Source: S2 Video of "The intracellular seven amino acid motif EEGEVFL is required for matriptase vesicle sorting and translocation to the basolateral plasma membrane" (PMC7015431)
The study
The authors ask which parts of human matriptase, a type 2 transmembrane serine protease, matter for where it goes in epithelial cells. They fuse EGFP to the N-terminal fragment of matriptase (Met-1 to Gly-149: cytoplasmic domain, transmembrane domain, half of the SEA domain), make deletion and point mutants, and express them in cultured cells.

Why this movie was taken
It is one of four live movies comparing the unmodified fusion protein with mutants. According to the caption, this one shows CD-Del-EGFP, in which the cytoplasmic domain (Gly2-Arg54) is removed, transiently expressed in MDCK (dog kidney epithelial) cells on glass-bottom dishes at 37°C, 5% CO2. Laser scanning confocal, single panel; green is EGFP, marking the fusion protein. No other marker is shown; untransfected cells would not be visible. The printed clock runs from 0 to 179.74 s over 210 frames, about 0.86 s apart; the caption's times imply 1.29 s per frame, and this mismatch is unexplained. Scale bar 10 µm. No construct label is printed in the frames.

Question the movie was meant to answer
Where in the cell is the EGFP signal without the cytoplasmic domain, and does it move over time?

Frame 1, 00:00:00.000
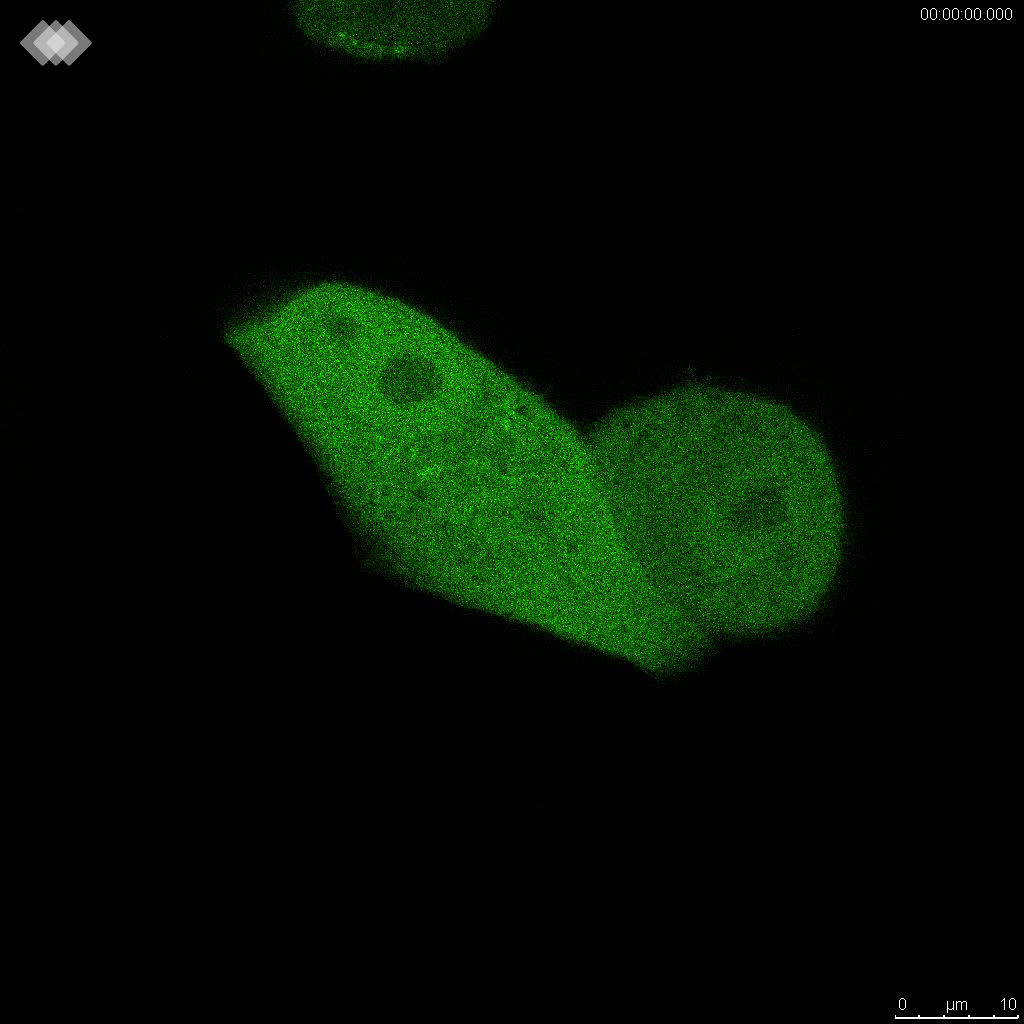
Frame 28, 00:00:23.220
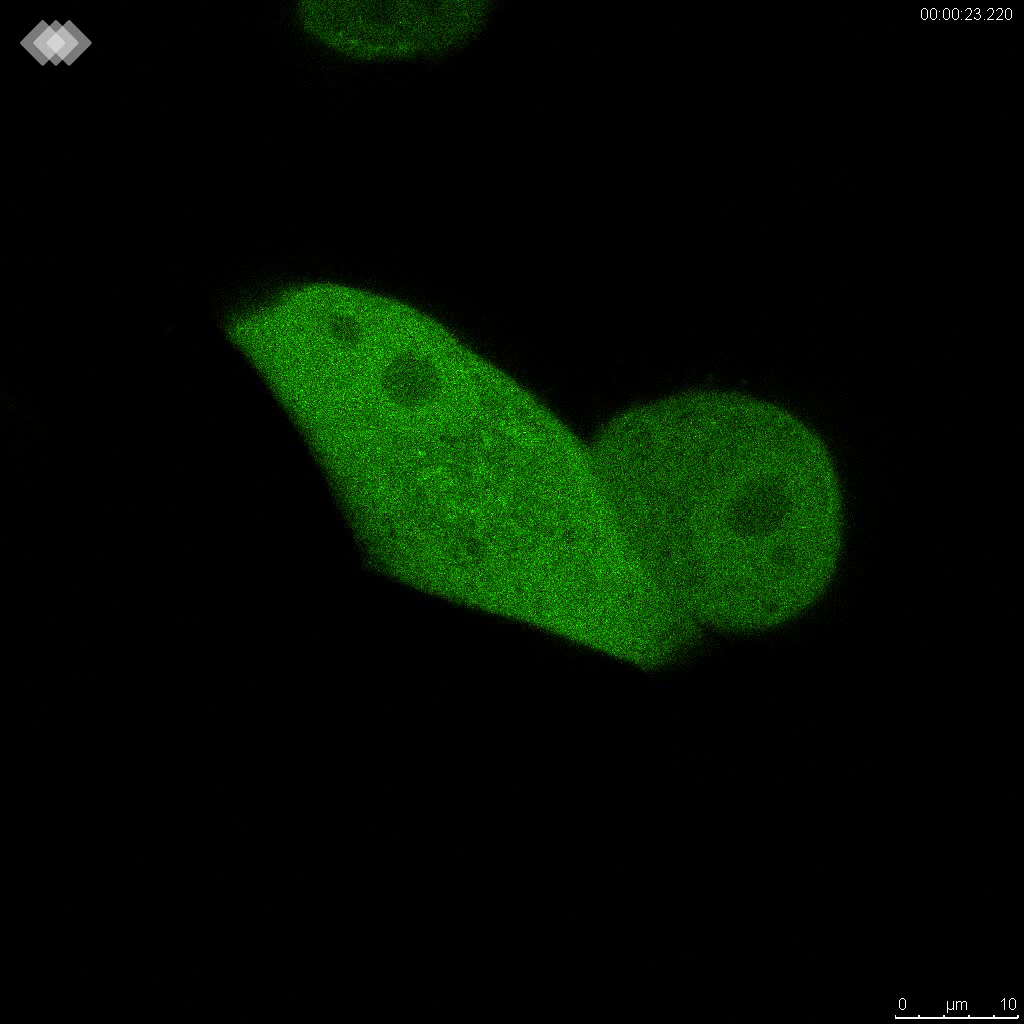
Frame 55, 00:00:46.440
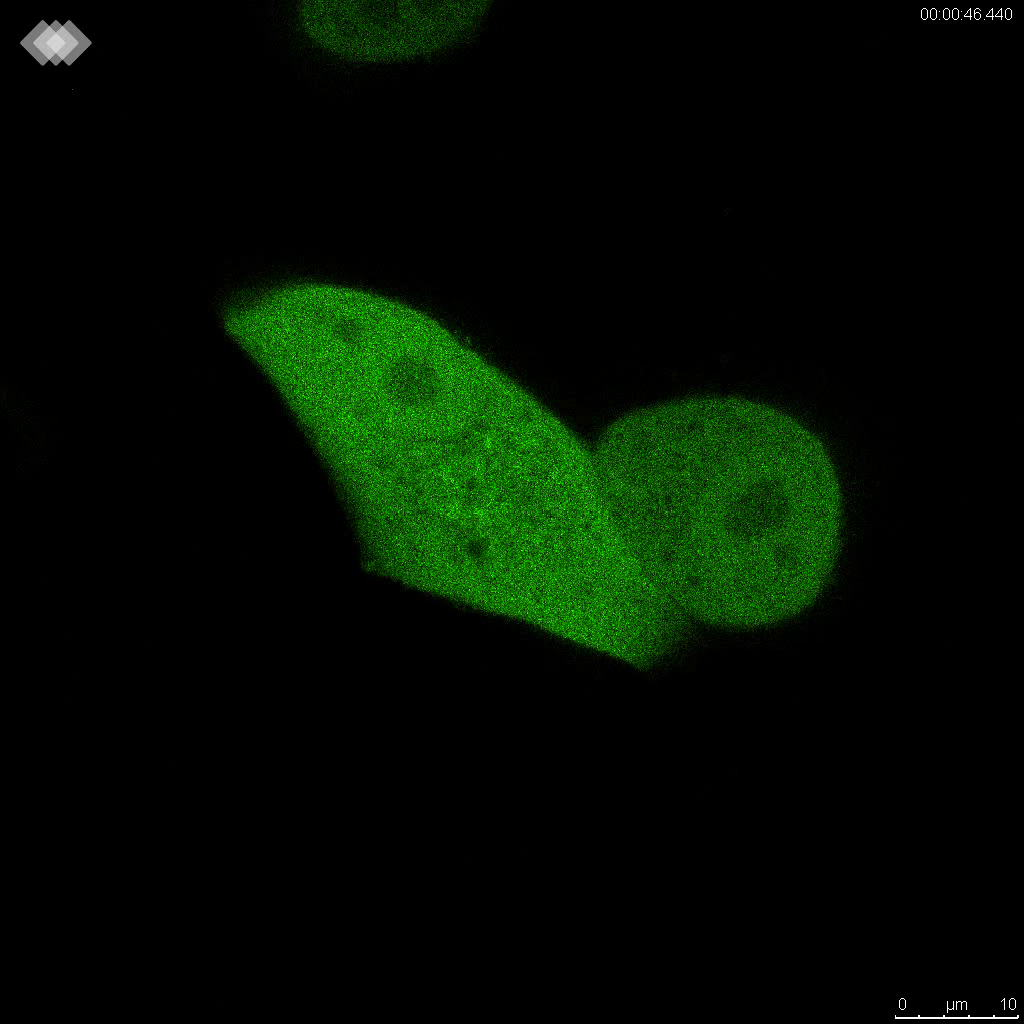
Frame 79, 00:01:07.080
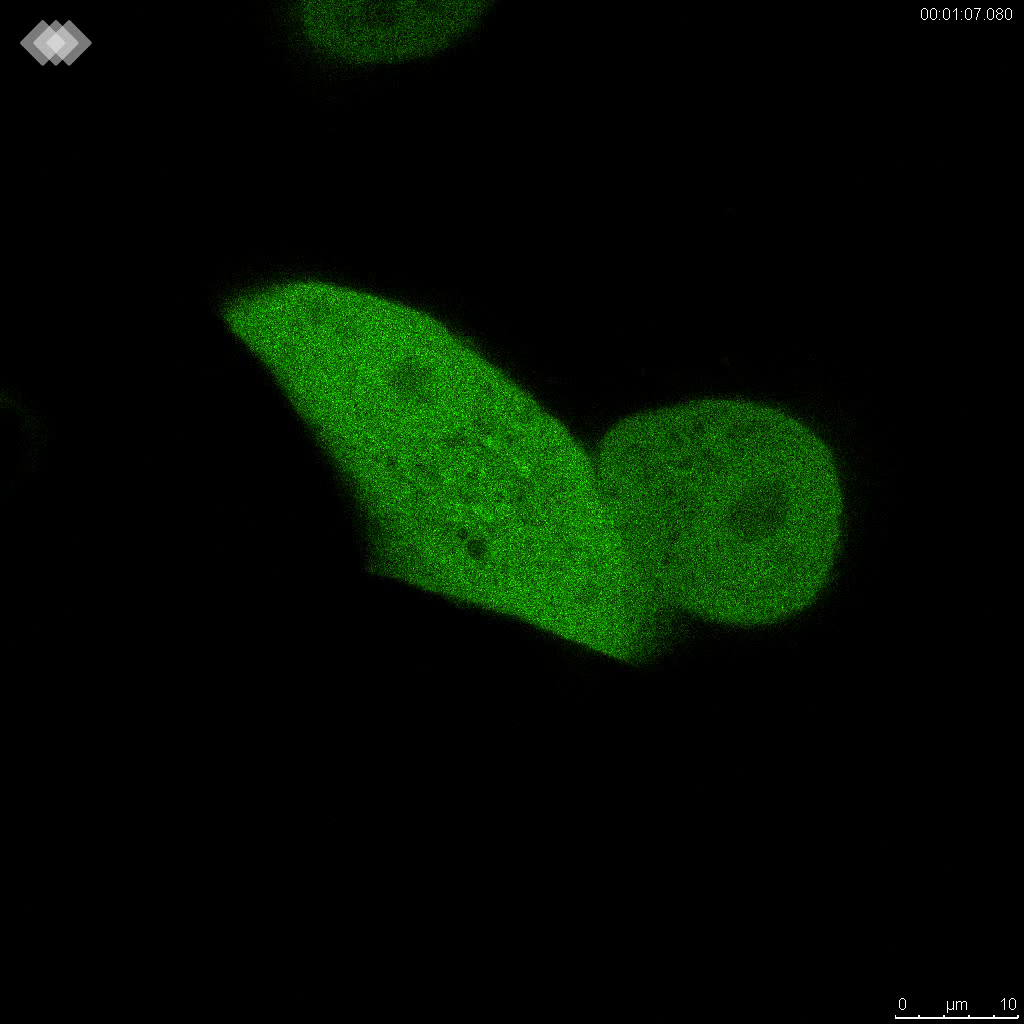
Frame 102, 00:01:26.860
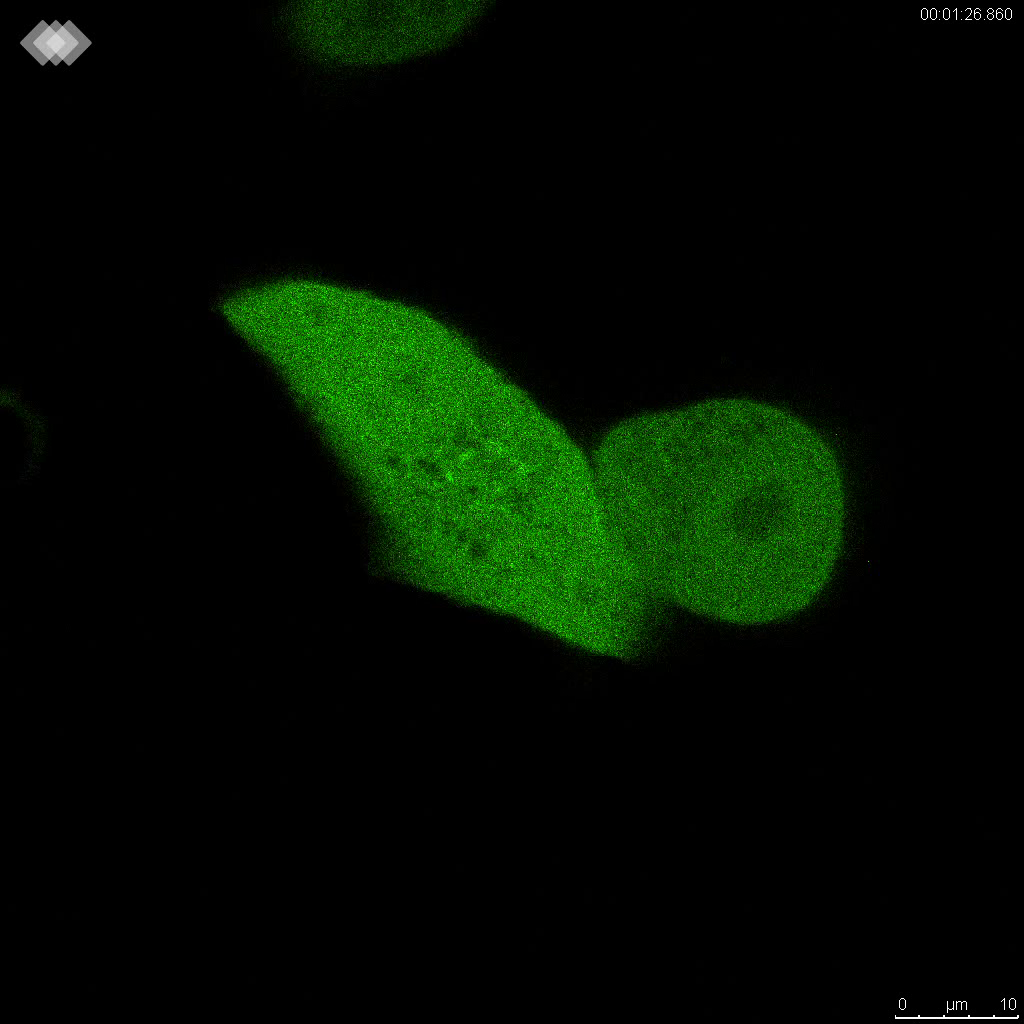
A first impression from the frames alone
A construct that keeps its membrane anchor behaves mostly as soluble, nucleus-permeant protein, with a small nuclear excess and no nuclear-envelope rim. Seen: EGFP fills the cell bodies and the smooth zones around the nucleolus-like bodies. Those zones are about 10-20% brighter than the granular cytoplasm, and no bright envelope, ER network or surface rim appears. Around frames 42-66 and 138-156 the border of the smooth zone in the elongated cell is, if anything, a faint darker arc. Known: a correctly inserted type 2 fusion with EGFP after the SEA fragment would keep EGFP in the ER lumen, away from the nucleus. Inference: much of the product never entered the ER, returned to the cytosol, or lacks the anchor. A lumenal cut alone would not explain it. The cytoplasmic domain may therefore matter for membrane insertion or topology before it matters for sorting, which would change how this mutant's failure to reach the surface is read.

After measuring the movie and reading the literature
Tail-less matriptase reporter fills cytosol and nucleus
In both measurable cells of this movie, matriptase reporter lacking its inner tail spreads through cytoplasm and nucleus instead of lighting up membranes; the paper already reports this and already suggests the protein may never enter the ER.

What could not be tested comes first: there is no blot, fractionation, glycosylation test, bleaching or free-EGFP control for this mutant, so cause and solubility stay inferred. The faint dark nuclear border was tested and failed: traced dips (0.944-0.971) lie within the range of sham traces in cytoplasm (0.905-1.013). It is visible by eye only.

Matriptase is held by one hydrophobic segment that also acts as its ER signal. A reporter placed beyond that segment should lie inside the secretory pathway or outside the cell, never in the nucleus. In both measurable cells of this movie (2 of 2) EGFP fills the nucleus. The smooth zones surround dark nucleolus-like bodies and are about 15% brighter than average cytoplasm in every usable frame (1.15 and 1.16). The excess shrinks to a few percent against the brightest cytoplasm and to 11% if a 30-level offset was clipped, so it is no sign of active import. No bright envelope appears, whereas all four nuclei measured in S3 and S4 have rims about twice their surroundings and dark interiors. Granules in both cells show that some product reaches organelles.

My best reading (about 55%) is failed ER insertion of most of the product. The deletion primer puts the hydrophobic segment straight after the first methionine and, set against Fig 4A, appears to omit W55 too. Downstream initiation would look the same; shared bases around the start codon make it less likely, not excluded. Reverse insertion with cleavage also remains. Evidence against a simple tail-loss story: tail-less DPP4 still inserts in part, one fixed CD-Del cell has a faint nuclear outline, and one fixed cell of a tail-retaining mutant also has a bright nuclear area.

The source paper already has the main point. It reports nuclear localisation with DAPI, homogeneous XZ distribution and this very field in Fig 6B. Its Results favour sorting and vesicle entry, but its Discussion and first rebuttal say the protein may be made in the cytosol and not enter the ER. A reviewer had warned about tail-deletion artefacts.

What is added is a ratio in two cells, a bright-rim test with positive controls, and the argument that vesicle missorting alone cannot put EGFP in the nucleus. This weakens this one mutant as evidence about sorting; it says nothing about the seven-residue motif mutants. Low novelty.

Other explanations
1) Downstream initiation, at in-frame matriptase M94 (no signal peptide predicted after it) or at EGFP's own start in the vector (established knowledge), giving anchor-free protein. About 22%. For: exactly a soluble pattern. Against: same immediate start context as the unmodified construct, whose interior is dim (12-16 grey levels against 105 at bright structures). Untested: no blot.
2) Reverse insertion (EGFP in cytosol) then cleavage. About 11%. For: losing N-flanking charge can flip a signal anchor (established knowledge). Against: intact inverted protein should mark ER and envelope; no bright rim, so cleavage would have to be nearly complete.
3) ER entry then return to cytosol. About 5%. A cut in the lumen alone keeps EGFP out of the nucleus; returned protein is usually degraded.
4) Correct insertion with only wrong vesicle entry (Results wording). About 4% for the main pool; does not explain nucleoplasmic EGFP.
5) Out-of-focus light or display artefact. About 3%. Against: in-plane dark nucleoli and a stable ratio over frames 1-172; offset changes the size, not the sign.

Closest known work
Nearest: PMC7015431 (opened; source paper) - same localisation and the ER-entry option stated. What is left as new is only a measured ratio in 2 cells and the bright-rim comparison with S3/S4.
PMC13631575 (opened, passages): matriptase M1I loses tail AND anchor by downstream initiation; predicted cytosolic, but found at the surface, with a cryptic signal after M180 predicted. Differs: full protease, no EGFP; our 149-residue fragment lacks M180.
PMC11721135 (opened, passages): tail-less type 2 protein DPP4 still inserts, with less at the surface. Differs: six-residue tail; no nuclear pool in passages read.
PMC3226628 (opened, passages): GOLPH2 anchor plus one positively charged tail residue suffices for Golgi; a tail-less EGFP fusion was partly at the nuclear membrane, not nucleoplasm.
PMC2843706 (opened, passages): EGFP as passively diffusing reference in COS-7/HeLa; its EGFP N/C value not retrieved.
PMC6269167 (search opening only): without EMC a first transmembrane segment inverts or fails to insert. Differs: receptor, trans factor.

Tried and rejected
Free ellipse fitting drifted off the CD-Del nuclei, so its CD-Del values were discarded; S3/S4 values kept as those fits follow the rims. First path tracing ran into the cell edge; CD-Del rim values discarded. Edge-excluded tracing first seemed to show a dark line beyond one sham, but five shams (0.905-1.013) overlap it, so that claim was withdrawn. The paper's 'stationary' reading of Fig 6B was not used: a uniform diffusing protein also looks stationary (inference).

